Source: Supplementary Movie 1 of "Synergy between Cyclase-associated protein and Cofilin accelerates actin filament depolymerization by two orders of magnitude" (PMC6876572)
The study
The authors use microfluidics-assisted TIRF microscopy and single-molecule imaging to test how two actin-binding proteins, Cofilin and Srv2 (the yeast Cyclase-associated protein, CAP), alone or together, affect the ends of actin filaments. There are no cells; all proteins are purified.

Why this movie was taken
It compares two conditions on single filaments. Preformed rabbit muscle actin filaments (10% Alexa-488 labelled, green) are held at their barbed ends by CapZ anchored on the coverslip and aligned by flow; the pointed ends are free and marked with white asterisks. Filaments were first aged for 15 min. Left panel: 1 µM budding yeast Cofilin labelled with Cy3 (Cy3-Cof1, red). Right panel: 1 µM Cy3-Cof1 plus 0.5 µM unlabelled Srv2, which is not visible. On-screen labels name the proteins; the first frame is labelled for actin only. Merged two-colour images; 50 frames, printed clock (min:s) from 0:00 to 1:36. Scale bar 5 µm.

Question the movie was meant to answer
How do Cofilin signal and filament length change over time in each condition, and do the two conditions differ?

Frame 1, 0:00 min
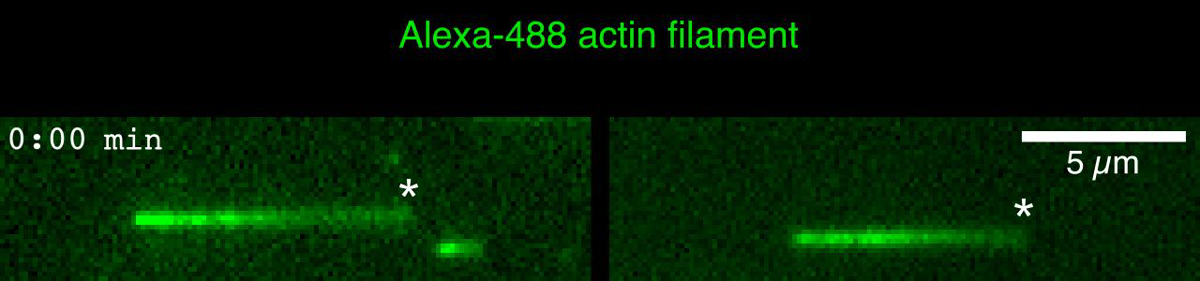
Each panel holds one purified actin filament, a two-stranded polymer that normally exchanges subunits quickly at its barbed end and slowly at its pointed end. Here CapZ anchors and blocks the barbed end, so subunits should leave only from the free pointed end (asterisk), or in whole pieces if the filament is severed. After 15 minutes of ageing, most subunits have probably hydrolysed their ATP and released phosphate. From other work, Cofilin prefers this ADP-actin, binds it cooperatively, twists the helix and promotes severing near the borders between decorated and bare segments. Bare ADP-actin loses well under one subunit per second at its pointed end, which would be invisible over 96 seconds. Srv2/CAP is known to aid Cofilin-driven severing and to recharge actin monomers with ATP; the experiment asks what it does at filament ends.

Both filaments are now intact and show no Cy3-Cof1 signal, so this is the undecorated starting state. They span about 8.5 µm (Cofilin panel) and 7 µm (Cofilin plus Srv2), roughly 3,100 and 2,600 subunits at 2.7 nm each. Their actin signal fades toward the pointed end, probably because the untethered end rides higher in the TIRF field, rather than because actin is missing there.

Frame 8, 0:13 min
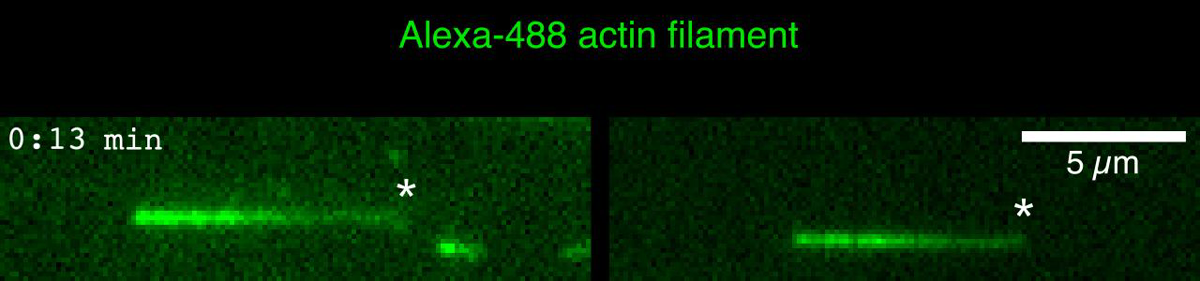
Both filaments are still in their undecorated baseline state. No Cy3-Cof1 signal has appeared on either one, and the label still names only actin, so Cofilin has probably not yet reached them in the flow, although binding too sparse to detect cannot be excluded.

Each pointed end stays where it was to within the frame-to-frame flicker, and no gap opens along either filament, so there is no visible severing. Over 13 seconds, a loss of about 0.3 µm, or roughly 110 subunits, should have been noticeable. Any pointed-end loss is therefore below about 8 subunits per second, a limit that easily accommodates the much slower rate known for bare ADP-actin.

The Cofilin-panel filament sways while its barbed end stays put, as expected if CapZ holds only that end. Its distal actin signal dims and recovers without a change in length, supporting the earlier view that the free end moves in and out of the TIRF field.

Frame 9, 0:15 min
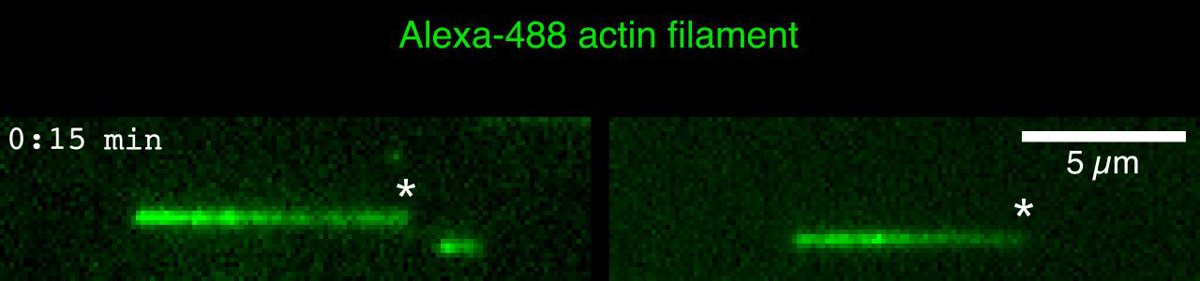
Both filaments remain bare and stable, but the solution around the Cofilin-panel filament is now changing. The diffuse actin signal around it falls by nearly half in 2 seconds while the filament itself stays bright, so fluorescent actin left in the flow is probably being replaced by the incoming solution. The Srv2 panel shows no such drop. Neither filament carries detectable Cy3-Cof1, both pointed ends are still at their asterisks, and no gap has opened along either one. Two seconds is too short to tighten the earlier limit on subunit loss, since even a few subunits per second would move an end by less than the optical resolution.

In the Cofilin panel, the distal actin is brighter and more even right up to the pointed end. That recovery without any lengthening fits the free end moving closer to the coverslip, perhaps as the flow changes, and confirms that the dim stretch seen at 0:13 still contained actin. A short actin piece downstream of this filament is no longer visible at the edge of the field. It was separate from the tethered filament and probably drifted off or out of the TIRF field, so it is not evidence of severing.

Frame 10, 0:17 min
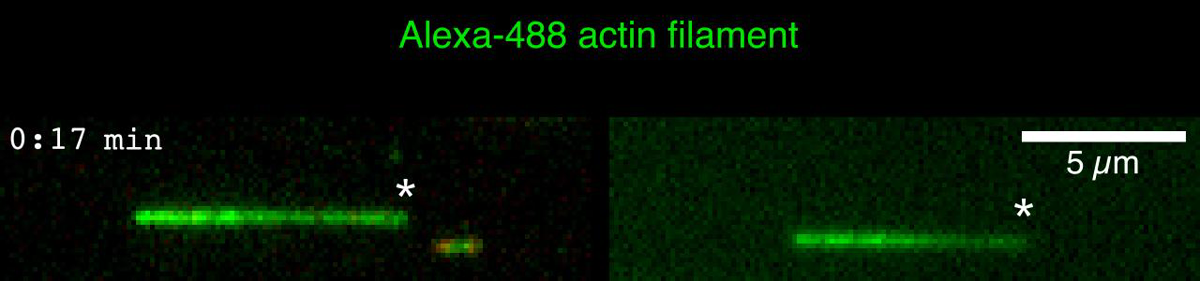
Cofilin has begun to decorate actin in the Cofilin-only chamber, most clearly on a neighbouring filament rather than on the tethered one. Cy3-Cof1 now marks a short actin piece just beyond the pointed end, mostly toward its two ends, with actin signal still dominant between them. This patchiness fits cooperative binding, in which Cofilin starts at a few sites and spreads from them, though so few pixels cannot show where binding began. The diffuse actin signal has been falling since 0:15 and drops again here, while the filament stays bright, so the Cofilin solution is probably still replacing the old one.

The tethered filament carries only faint Cy3-Cof1 foci, the clearest about 1.8 and 6.7 µm from its barbed end, as expected if Cofilin is starting at separate sites. It keeps its full length, with no break. The Srv2 panel shows neither Cofilin nor shortening, and its actin signal is undimmed, so the two conditions cannot yet be compared.

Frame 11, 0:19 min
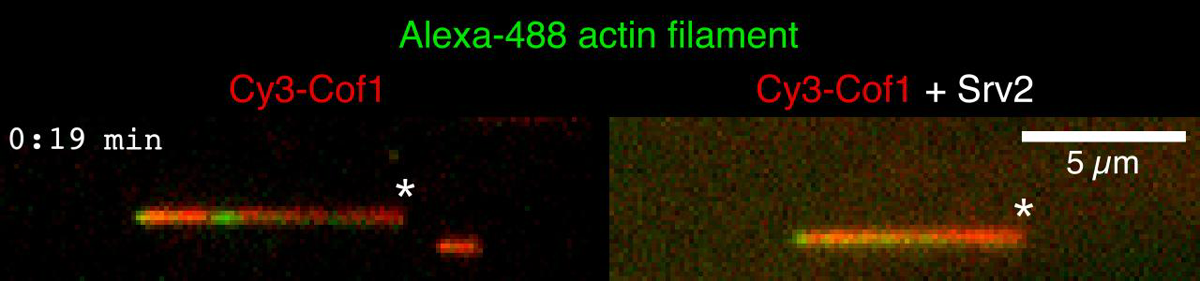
Cofilin has now bound along most of both tethered filaments. Cy3-Cof1 reaches both pointed ends, and the short neighbouring piece, patchy at 0:17, is now coated throughout. In the Cofilin-only chamber, a mainly bare stretch of roughly 1 µm remains 2 to 3 µm from the barbed end. With Srv2, decoration is more mixed with actin signal nearer the barbed end. Covering microns within two seconds suggests that Cofilin started at many sites and spread cooperatively from each. Srv2 does not prevent this loading.

The actin signal weakens where Cofilin is dense and stays bright in the bare stretch, so binding probably dims it, perhaps because Cy3 quenches Alexa-488; it need not mean actin loss. Both filaments keep their full length to within about 0.2 µm and show no break, so dense decoration precedes any clear disassembly. The Srv2 panel's Cy3 signal, background included, appears abruptly, so Cy3 was probably not displayed there before. Its actin signal, however, was undimmed at 0:17 and falls by about 40% here, so most Cofilin loaded after 0:17 there too. The two chambers are separate runs, so finer differences in onset should not be compared.

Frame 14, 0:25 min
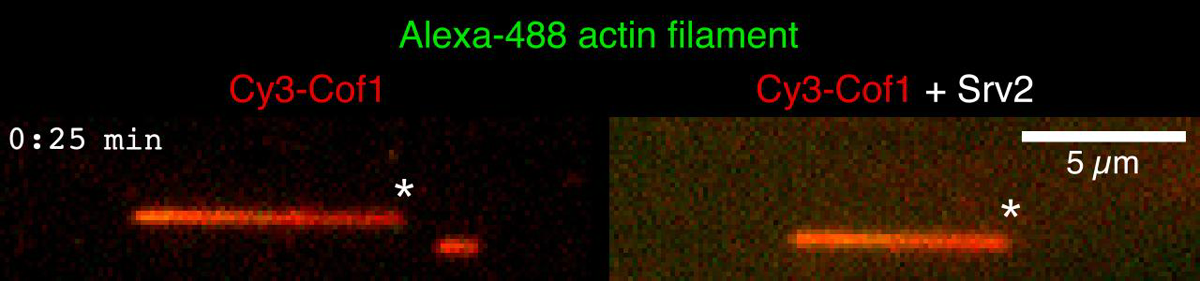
Cofilin finishes coating both filaments, and the two conditions now begin to differ: the filament with Srv2 starts losing actin from its pointed end. In the Cofilin-only chamber, the bare stretch of about 1 µm fills with Cy3-Cof1 by 0:21, probably as neighbouring decorated segments spread into it and new binding starts within it. No break opens there. From other work, saturation suppresses severing by removing the borders between bare and decorated actin. This filament's pointed end stays in place.

With Srv2, the equally coated filament's pointed end retreats about 0.4 to 0.5 µm in 6 seconds while its barbed end holds. That is roughly 150 to 170 subunits, or 25 to 30 per second, far above the known rate for bare ADP-actin. The gradual retreat without a gap suggests that Srv2 helps release Cofilin-bound terminal subunits, though severing of pieces too small to resolve, or the tip lifting out of the TIRF field, remains possible over so short a stretch.

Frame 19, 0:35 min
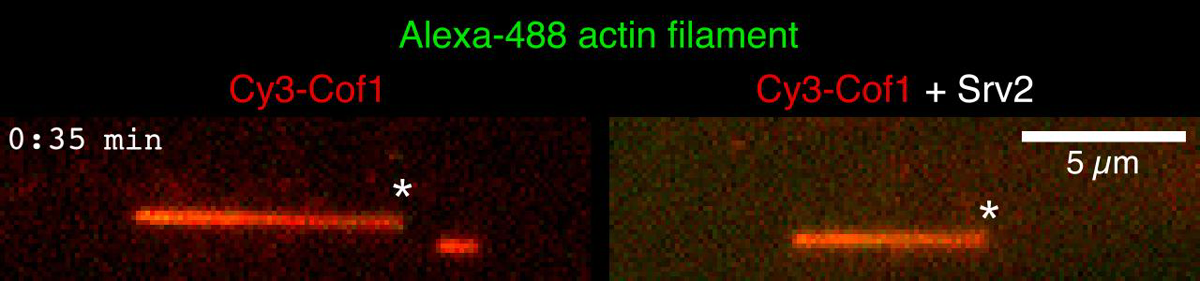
With Srv2, the Cofilin-coated filament keeps losing actin from its pointed end at a steady pace. The end retreats about another 0.7 µm in 10 seconds, leaving about 5.9 µm, while the CapZ-held barbed end stays put. That is roughly 25 subunits per second, matching the previous interval.

The retreat continues in one direction, and the new tip stays bright and well defined, so a tip lifting out of the TIRF field is now an unlikely explanation. No gap or visible step appears, which favours subunit-by-subunit release over severing, although loss of pieces of a few tens of subunits would look the same. Cy3-Cof1 still reaches the receding tip, so the filament need not shed its Cofilin before it shortens. Srv2 probably weakens the contacts of Cofilin-bound terminal subunits.

The Cofilin-only filament stays coated and unbroken, and its pointed end moves by no more than about 0.1 µm, or under roughly 4 subunits per second. Cofilin saturation alone therefore does not produce the fast loss.

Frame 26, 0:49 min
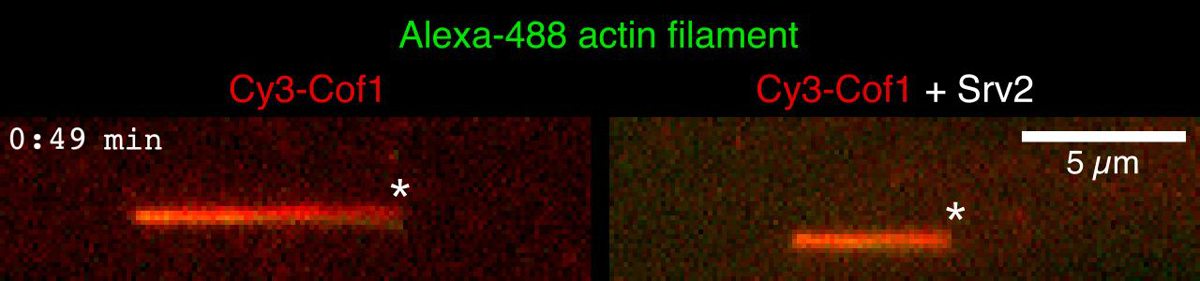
With Srv2, the Cofilin-coated filament keeps disassembling from its pointed end, but its pace roughly doubles within this interval. The end retreats about 1.2 µm in 14 seconds, leaving about 4.8 µm, while the CapZ-held barbed end stays put. That averages roughly 30 subunits per second, made up of about 20 per second until 0:43 and about 45 per second afterwards. No gap or detached fragment appears, so loss still comes from the tip. A twofold change on an evenly coated filament is more than chance release of single subunits would give. Srv2 may engage the tip more at some times than others, or the tip may shed some pieces of a few tens of subunits, too small to resolve here.

The Cofilin-only filament stays coated and changes by less than about 0.1 µm, tightening its limit to under about 3 subunits per second. Its distal actin and Cy3-Cof1 signals separate sideways, probably because the free end sways between the two exposures. The coated neighbouring piece keeps its length until 0:47, then vanishes whole by 0:49, so it probably detached rather than depolymerised.

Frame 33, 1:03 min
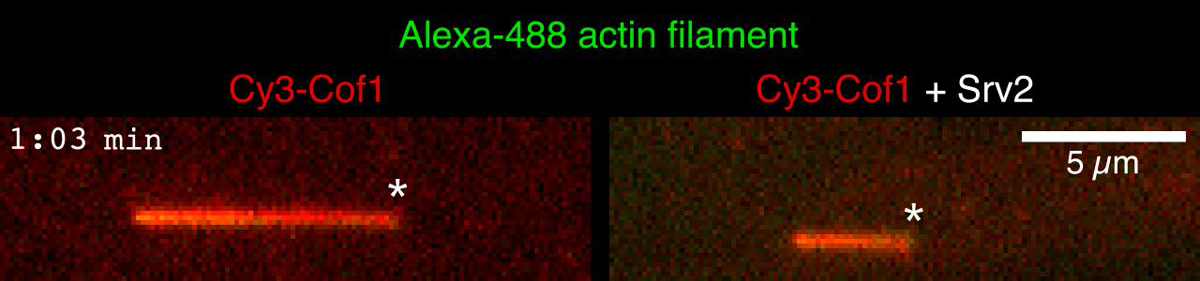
With Srv2, the Cofilin-coated filament keeps disassembling from its pointed end, but it nearly halts partway through. It loses roughly 1.2 µm in 14 seconds, leaving about 3.6 µm, while the CapZ-held barbed end stays put. That averages about 32 subunits per second, so the average shows no dependence on remaining length, as expected if Srv2 acts at the end.

The fast loss continues until 0:53, then the end retreats less than 0.1 µm by 0:59, under about 5 subunits per second, although the filament remains coated. It then loses about 0.65 µm by 1:03, some 60 per second. Actin and Cofilin signals both show the halt, so it is probably a real pause. In other work, light-induced actin dimers make filaments depolymerise intermittently (work cited in PMC5505869); such a lesion at the tip, or a lapse in Srv2 binding, could explain it. The fast release afterwards may include small unresolved pieces. No gap or visible fragment appears.

The Cofilin-only filament stays coated and unbroken. At about 8.1 µm, it has probably crept back by roughly 0.1 µm since it was coated, about 1 subunit per second.

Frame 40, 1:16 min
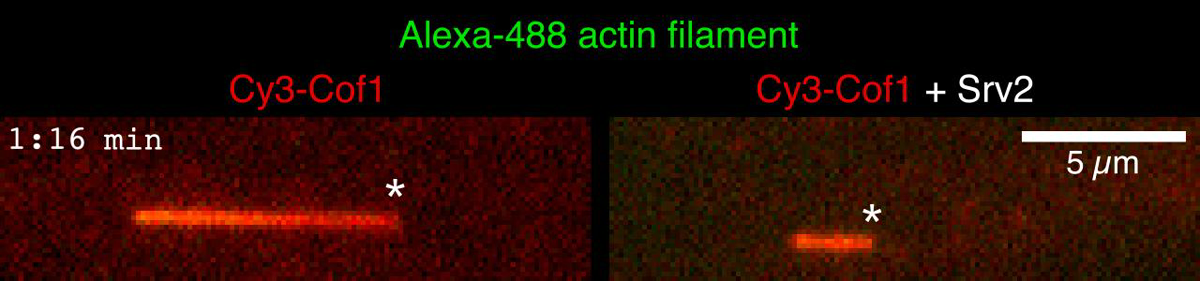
With Srv2, the Cofilin-coated filament keeps losing subunits from its pointed end, now at a much more even pace. The end retreats about 1.2 µm in 13 seconds, mostly in steps of roughly 0.2 µm every 2 seconds, leaving about 2.5 µm still held by CapZ. That is about 33 subunits per second, close to the earlier averages. No further halt occurs, so whatever stopped the tip after 0:53 was local or temporary.

The rate holds although well over half of the filament is gone. Severing along the length should slow as fewer sites remain, so this favours Srv2 repeatedly releasing Cofilin-bound subunits at the tip. Without an Srv2-only filament, the movie cannot show that Srv2 needs Cofilin for this. From other work, the N-terminal half of CAP alone speeds pointed-end loss only about fivefold, far less than with Cofilin (PMC10638096).

The Cofilin-only filament stays coated, unbroken and about 8.1 µm long. Its free end sways, but its pointed end moves by less than about 0.1 µm, so any loss is at least tenfold slower.

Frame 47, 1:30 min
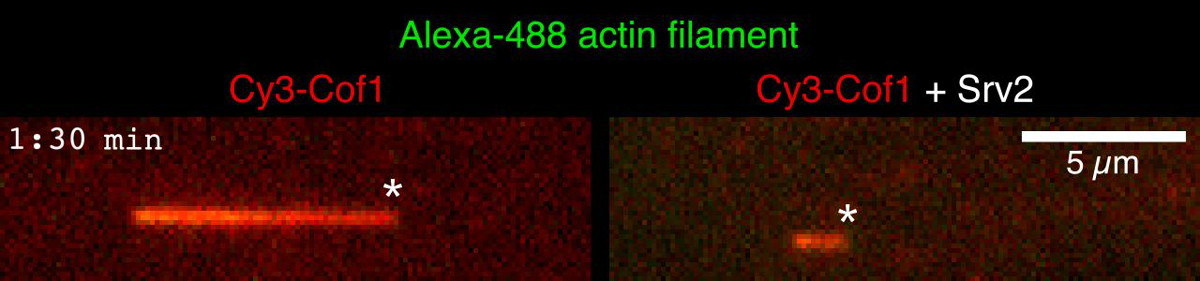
With Srv2, the Cofilin-coated filament disassembles from its pointed end at full speed for most of this interval, then nearly halts. The end retreats about 0.7 µm from 1:16 to 1:24, about 30 subunits per second, as before. By 1:26 it has slowed, and from 1:26 to 1:30 it moves by less than about 0.1 µm, leaving roughly 1.6 to 1.8 µm on the CapZ anchor. The interval's average of about 20 per second therefore mixes full-speed loss with a near-halt.

The halt resembles the one from 0:53 to 0:59, when the filament was more than twice as long, so closeness to the anchor is not needed to explain it. A light-induced actin dimer at the tip or a lapse in Srv2 binding remains possible. Fewer severing sites on a shorter filament should instead slow the loss gradually. Cy3-Cof1 still spans the remnant, which dims without a gap. The Cy3 background dims at the same time, so some of this is probably optical, and it is not good evidence of lost Cofilin.

The Cofilin-only filament stays coated and unbroken, with no pointed-end loss clear enough to measure within this interval.

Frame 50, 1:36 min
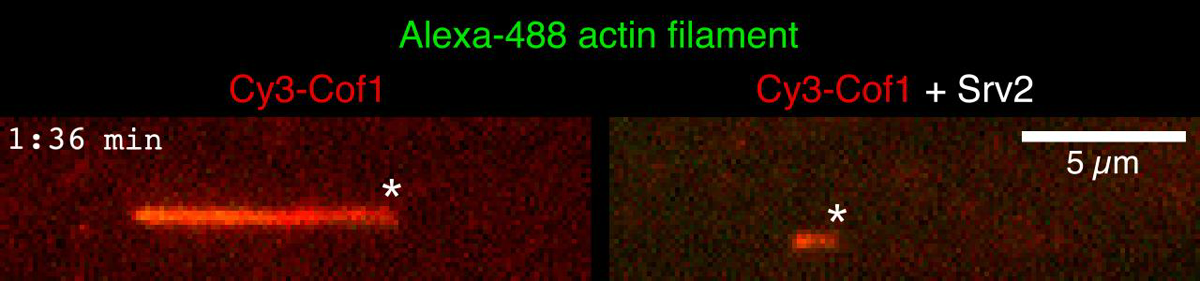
With Srv2, the filament resumes losing subunits from its pointed end after the near-halt and is still shortening when the movie stops. The end retreats about 0.2 to 0.3 µm in 6 seconds, leaving about 1.4 µm on the CapZ anchor. At about 15 to 20 subunits per second, this is slower than the usual 30, but the interval is too short to tell a lasting slowdown from another brief hesitation.

Since Cofilin loaded, this filament has lost about 5.6 µm, or some 2,100 subunits in 77 seconds, averaging 27 per second without a visible break. The Cofilin-only filament remains coated at about 8.0 µm, having lost only about 0.2 µm in the same time, close to 1 subunit per second. That is faster than known for bare ADP-actin (about 0.2 per second, PMC5505869) and fits other work in which Cofilin coating alone modestly speeds pointed-end loss (PMC6876575). Cofilin alone thus leaves this filament nearly stable, while adding Srv2 is associated with roughly thirtyfold faster loss, probably by releasing terminal Cofilin-bound subunits. Only one tethered filament per condition is shown.

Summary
Purified actin filaments, aged to mostly ADP-actin and capped at their barbed ends by CapZ, should lose subunits only from their free pointed ends unless they sever. From 0:00 to about 0:17, neither tethered filament showed clear shortening. By 0:19, Cy3-Cof1 had loaded along most of both, probably by cooperative spreading from many sites, and by 0:25 it coated them. The Cofilin-only filament then stayed unbroken, creeping from about 8.2 µm when coated to about 8.0 µm at the end, close to 1 subunit per second. With Srv2, the coated filament shortened from its pointed end, from about 7 µm to 5.9 µm at 0:35, 3.6 µm at 1:03 and 1.4 µm at 1:36. That averages about 27 subunits per second, but unevenly: the pace ranged from about 20 to 45 per second for seconds at a time, with near-halts at 0:53–0:59 and 1:26–1:30 and a faster burst after the first. No gap or fragment appeared, and Cofilin reached the receding tip. Srv2 therefore probably weakens the contacts of Cofilin-bound terminal subunits and releases them repeatedly. Independent work places CAP at the pointed end, where it loosens the contact between terminal subunits (PMC6876575).

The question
Cofilin signal rose from little or none to nearly full coating in both conditions within a few seconds (0:17 to 0:25), then persisted on whatever filament remained. Length diverged: the Cofilin-only filament lost about 0.2 µm after coating, whereas the filament with Srv2 lost about 80% of its length, roughly thirtyfold faster. The frames at 0:35, 1:03 and 1:36 show this clearly, against the bare state at 0:00. The size of the effect agrees with an independent study of CAP's N-terminal half on Cofilin-coated filaments, up to about 30-fold (PMC6876575). The movie answers the question clearly for these two filaments. It does not show how filaments vary, what Srv2 does without Cofilin, or whether subunits leave singly. Dimming of actin places most Cofilin loading after 0:17 in both chambers, but finer onset differences between separate runs cannot be compared.

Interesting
First, loss with Srv2 nearly halted twice, at 0:53–0:59 with over 4 µm left and at 1:26–1:30 with under 2 µm left, and resumed each time. Closeness to CapZ therefore does not explain both. Light-induced actin dimers, known to interrupt depolymerisation, or lapses in Srv2 binding could. Confidence is high that the pace varied and low on the cause. Lower light doses, and labelled Srv2 watched at the tip through a pause, would test it. Whether loss stays slower over the last 1.5 µm is unresolved.

Second, neither tethered filament visibly severed, although decoration was patchy at 0:19. In other work, borders between bare and decorated actin promote severing (PMC7961102), so rapid saturation at 1 µM may have left too little time for it. Confidence is moderate, from only two filaments. Lower Cofilin concentrations, with many filaments scored for breaks, would test it.

Third, the Cofilin-only filament shortened slowly, by about 0.2 µm after coating. Cofilin alone might modestly speed pointed-end loss, with Srv2 amplifying that step. Confidence is moderate, because actin and Cofilin signals agree and other work reports such an effect (PMC6876575), but the change is near the optical limit and sway could add to it. Recording for 10–20 minutes alongside bare and Srv2-only filaments would test it.

